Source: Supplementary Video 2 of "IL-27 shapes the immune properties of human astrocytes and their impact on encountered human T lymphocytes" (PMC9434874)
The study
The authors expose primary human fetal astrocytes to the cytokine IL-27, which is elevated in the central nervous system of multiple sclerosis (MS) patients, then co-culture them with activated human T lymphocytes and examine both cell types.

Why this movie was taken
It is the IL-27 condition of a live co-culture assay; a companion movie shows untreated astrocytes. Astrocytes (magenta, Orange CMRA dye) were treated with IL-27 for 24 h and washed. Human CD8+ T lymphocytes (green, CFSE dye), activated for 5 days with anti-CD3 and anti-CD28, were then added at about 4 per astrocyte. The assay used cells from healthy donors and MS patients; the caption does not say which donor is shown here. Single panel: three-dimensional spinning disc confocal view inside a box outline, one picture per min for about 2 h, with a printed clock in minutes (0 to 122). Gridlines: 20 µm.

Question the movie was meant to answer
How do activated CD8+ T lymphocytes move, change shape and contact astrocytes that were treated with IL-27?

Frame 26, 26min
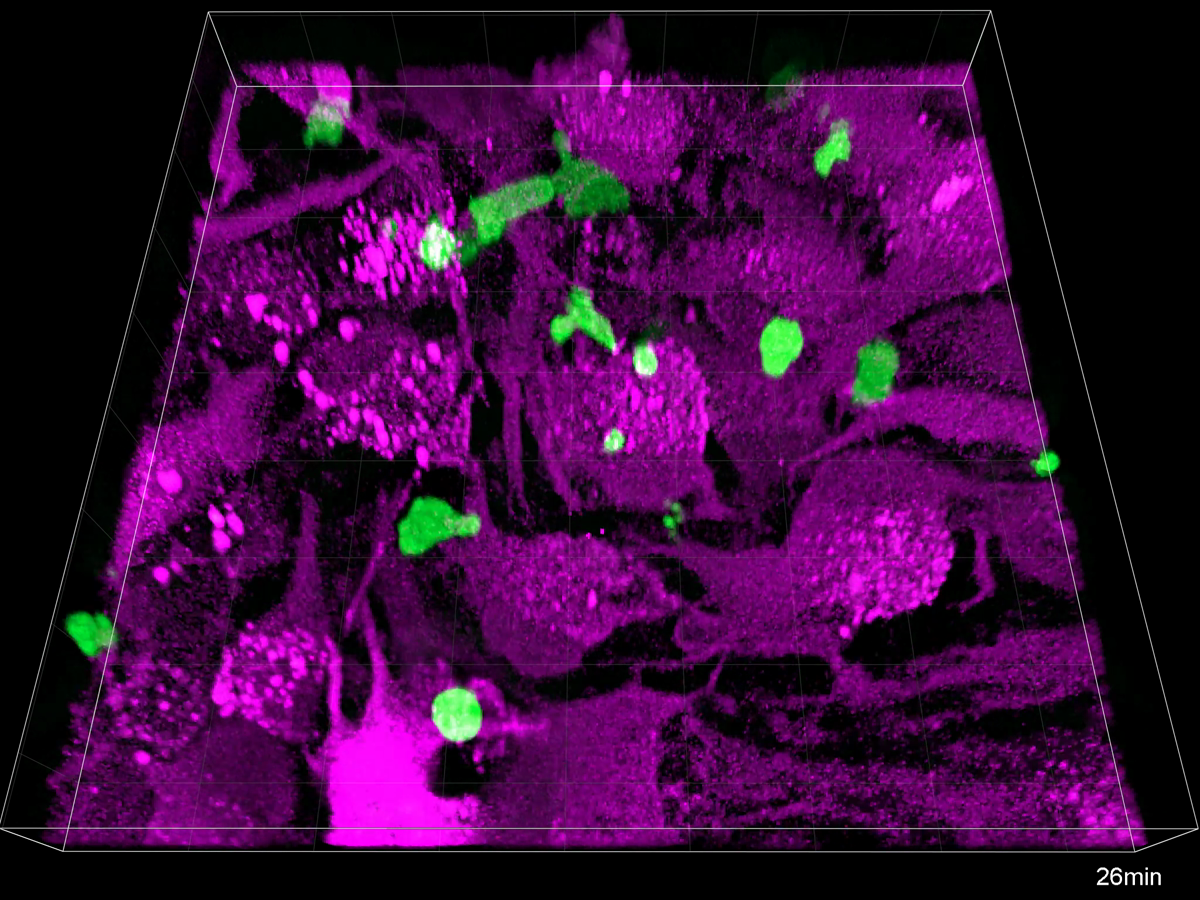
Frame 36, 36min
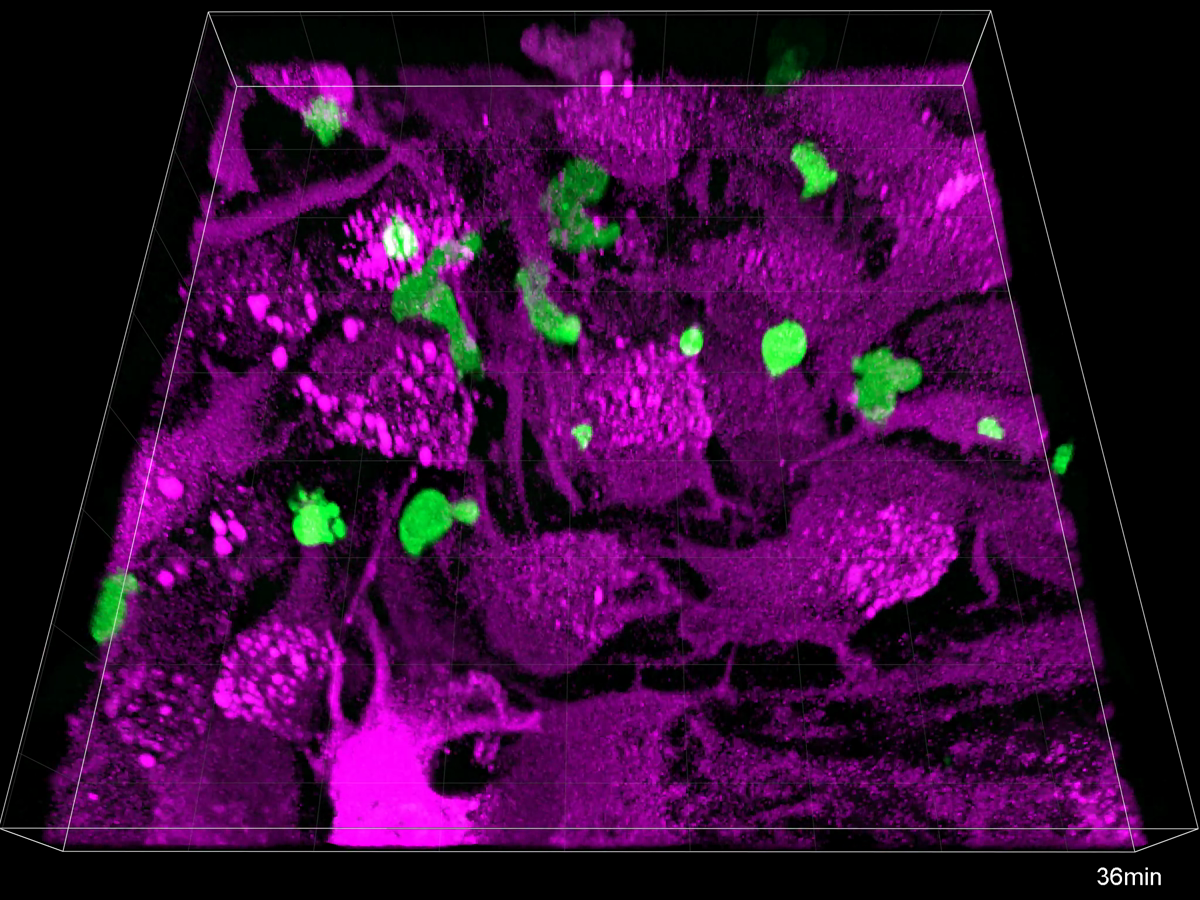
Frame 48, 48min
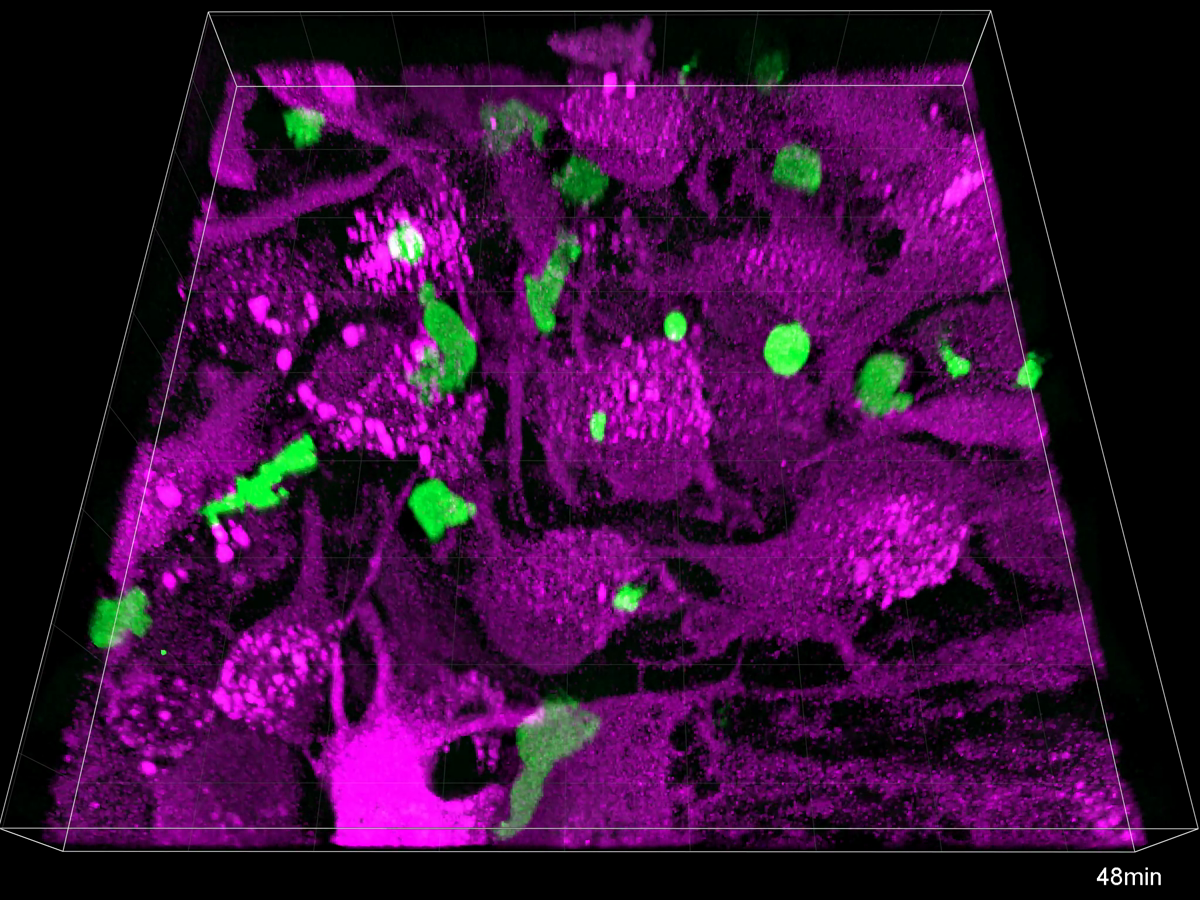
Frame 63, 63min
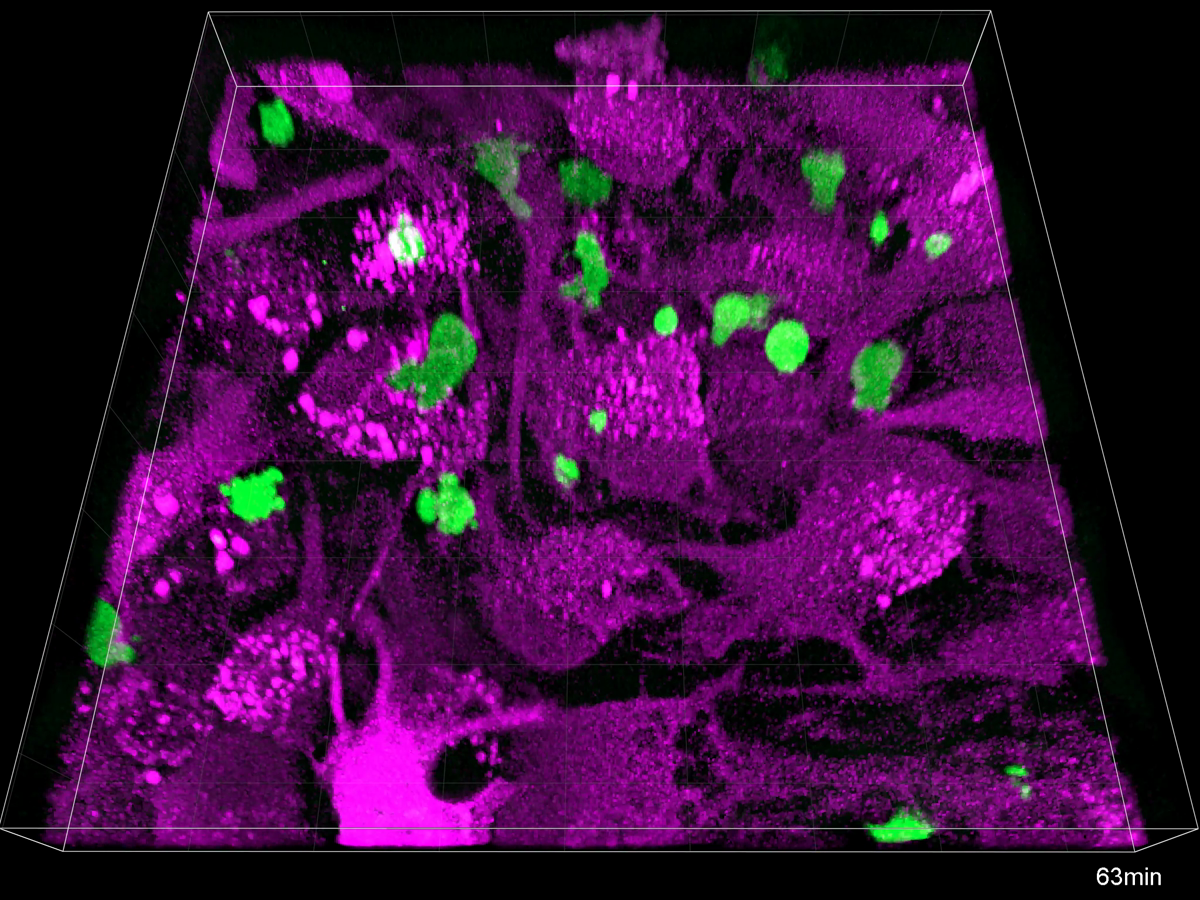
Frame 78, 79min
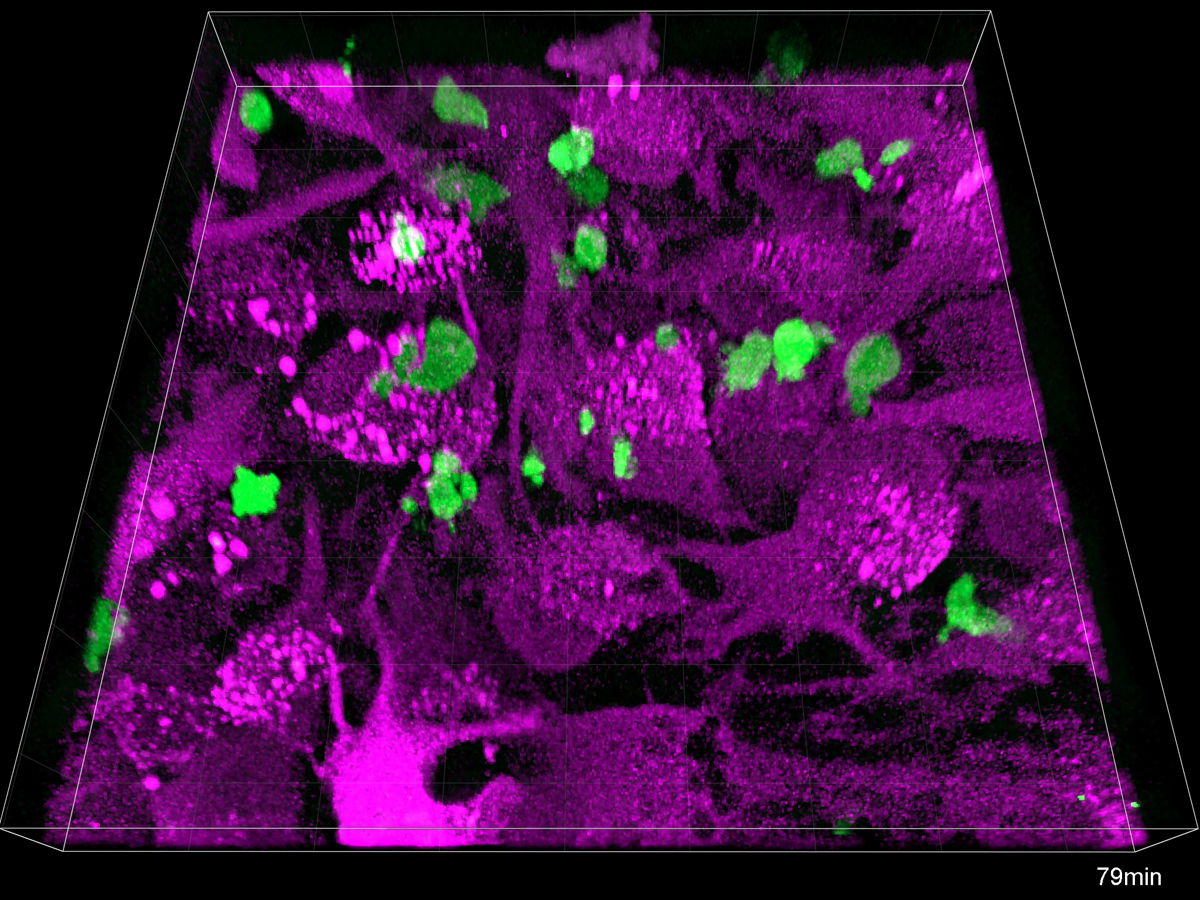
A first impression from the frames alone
A parked small body loses CFSE signal abruptly, gains CMRA-channel signal and then persists as a pale sphere. Seen: a small bright body appears on the central astrocyte around frames 26-28 and is parked at its rear margin as a round body by about frame 35. It stays bright for about 40 min, then dims between frames 75 and 79 while CMRA-channel signal rises. It remains a pale sphere in place to frame 120 without visibly shrinking, while neighbouring lymphocytes stay bright. Established: fluorescein dyes dim at acidic pH, and permeabilised cells can lose unbound dye. Inference: a long wait followed by a switch lasting minutes suggests a threshold event, such as membrane permeabilisation or phagosome acidification with fusion to CMRA-loaded vesicles. The CMRA gain favours exchange with the astrocyte over simple leakage, but does not prove it.

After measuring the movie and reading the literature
Astrocyte apparently swallows and processes a lymphocyte fragment
In one event, a small lymphocyte-derived body moves into a cultured human astrocyte, loses much of its green dye within about three minutes roughly ten minutes later, and then slowly takes on the astrocyte's dye colour, as expected (but not proven) if it was swallowed and digested.

No z-sections, acid reporter or death dye exist for this event, and it is one body among about 35 green tracks in two movies. Uptake and acidification are therefore inferences.

The first reader's event is real, and an earlier step changes its meaning. A small CFSE-positive body, about 5 µm wide, reaches the central astrocyte at frame 26 and stays near its rear edge. At frames 64-67 it moves into the granule-filled soma. Astrocyte dye at that spot falls from 112-142 to 34 as it arrives, leaving a dark hole in the CMRA channel. The display does not hide one colour behind another: T-cell pixels carry the same red as those pixels without a T cell, within 6%. In 75 bright-blob measurements only this body has a strong deficit, in 9 of them; a cruder core-minus-ring measure, however, gives similar deficits in three other tracks. The simplest reading is a pocket or vacuole that pushes cytoplasm aside.

Nine to ten minutes later the green falls. At the unsaturated edge the midpoint is frame 75.8 and the fall takes about 3 min. The red rise is later (79.9) and slower, about 11 min. Red ends at 186, above its surroundings and the level before arrival, as a disc coincident with residual green. Whole-field intensity is steady. Loss of focus, a passing granule or bleaching fit poorly.

Entry, rapid loss of a fluorescein dye, then slower gain of host dye is what phagosome acidification followed by delivery of host material predicts; FITC beads in epithelial cells behave comparably. Two points speak against it: green climbs again after the switch, from 165 to 204, and CFSE can be lost without an astrocyte, as by a body in a gap in the companion movie, which gained no red. Acid and leakage cannot be separated. 'Without shrinking' is true only after the switch; apparent area halves during it, partly because of display saturation.

There is no replicate. A second body on the same astrocyte fades and fragments differently, and none of 11 green tracks in the companion movie matches.

The paper reports motility only. Its Fig. 5A labels this field untreated, while the video caption says IL-27. IL-27 should not be invoked.

Astrocytes engulfing corpses is established, and removal of apoptotic lymphocytes by astrocytes has been studied (title only). What remains new is the cargo and the minute-scale order, in one event; one study saw no acidification for days. Raw z-sections, LAMP1 or LysoTracker, a pH-insensitive T-cell label and propidium iodide would decide.

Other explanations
1. Membrane rupture of a dying body held in an astrocyte pocket: CFSE leaks, then CMRA-labelled protein binds. For: 1 body in a cell-poor gap fades without an astrocyte, so dye loss needs no uptake. Against: it gained no red and dimmed over about 10 min. May coexist with uptake. About 0.25 as main cause of the green loss.
2. Body sinks out of the z range or behind the astrocyte and cytoplasm covers it. For: rendered view, no z data. Against: a sharp green sphere persists 40 frames in place; T cells are additive in this display, so covering would not dim green; red ends above the pre-arrival level (186 against 112-142). About 0.1.
3. Dent or gap under or around a body that is not enclosed: explains the hole only. For: the group describes T cells pushing into and under astrocytes (PMC8100528), and other tracks have large core-ring deficits. Against: other measured blobs kept normal red; gives no dye switch. About 0.15.
4. Astrocyte granule over the body. Against: red is a filled disc the size of the body for 40 frames; nearby granules keep their places. About 0.03.
5. Bleaching, drift, display or compression change. Against: global means steady, no jumped frames. About 0.02.

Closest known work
NEAREST, opened: PMC3312890 (passages): time-lapse and EM show astrocytes engulfing whole dead cells and degrading debris. Same act; differs in mouse neural cultures and neural corpses, which were stored and not acidified by pHrodo for 3 days. Left as new here: T-cell cargo in a human astrocyte, and the minute-scale order of the two dye changes, in 1 event.
PMC2699028 (passages): single FITC-bead dimming as marker of acidification in epithelial cells, fusion measured separately. Same logic, other cargo and cell.
PMC9305589 (passages): review; cites Magnus et al. 2002 (astrocytes less efficient than microglia in removing apoptotic lymphocytes) and Loov et al. 2015 (slow degradation in phagocytic astrocytes). Both seen by title only (Loov, PMC6728804, not available). Magnus is the closest biological precedent and was not read.
PMC8100528 (passages): same assay and group; rare blebbing T cells excluded as dying; the passages found describe no uptake.
PMC11024195 (passages): tandem reporter whose green quenches in acidic phagosomes after corpse uptake.
PMC9592609 (abstract only): astrocytes clear microglial debris.

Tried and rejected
- Exit from z range, passing granule, bleaching and display changes: tested as far as a rendered movie allows, not supported.
- Occlusion of red by bright T cells as cause of the hole: rejected by the additive-display test and blob ratios.
- Uniqueness of the hole by core-minus-ring: failed; three other tracks have similar deficits.
- The '40 min wait' as the relevant delay: replaced by 9-10 min from entry at frames 65-67.
- Second body on the same astrocyte as replicate: fades and fragments without the sphere-and-red pattern.
- Attribution to IL-27: unsafe because figure and captions conflict.
- Size of CFSE loss: not measurable, as green is clipped before the drop.

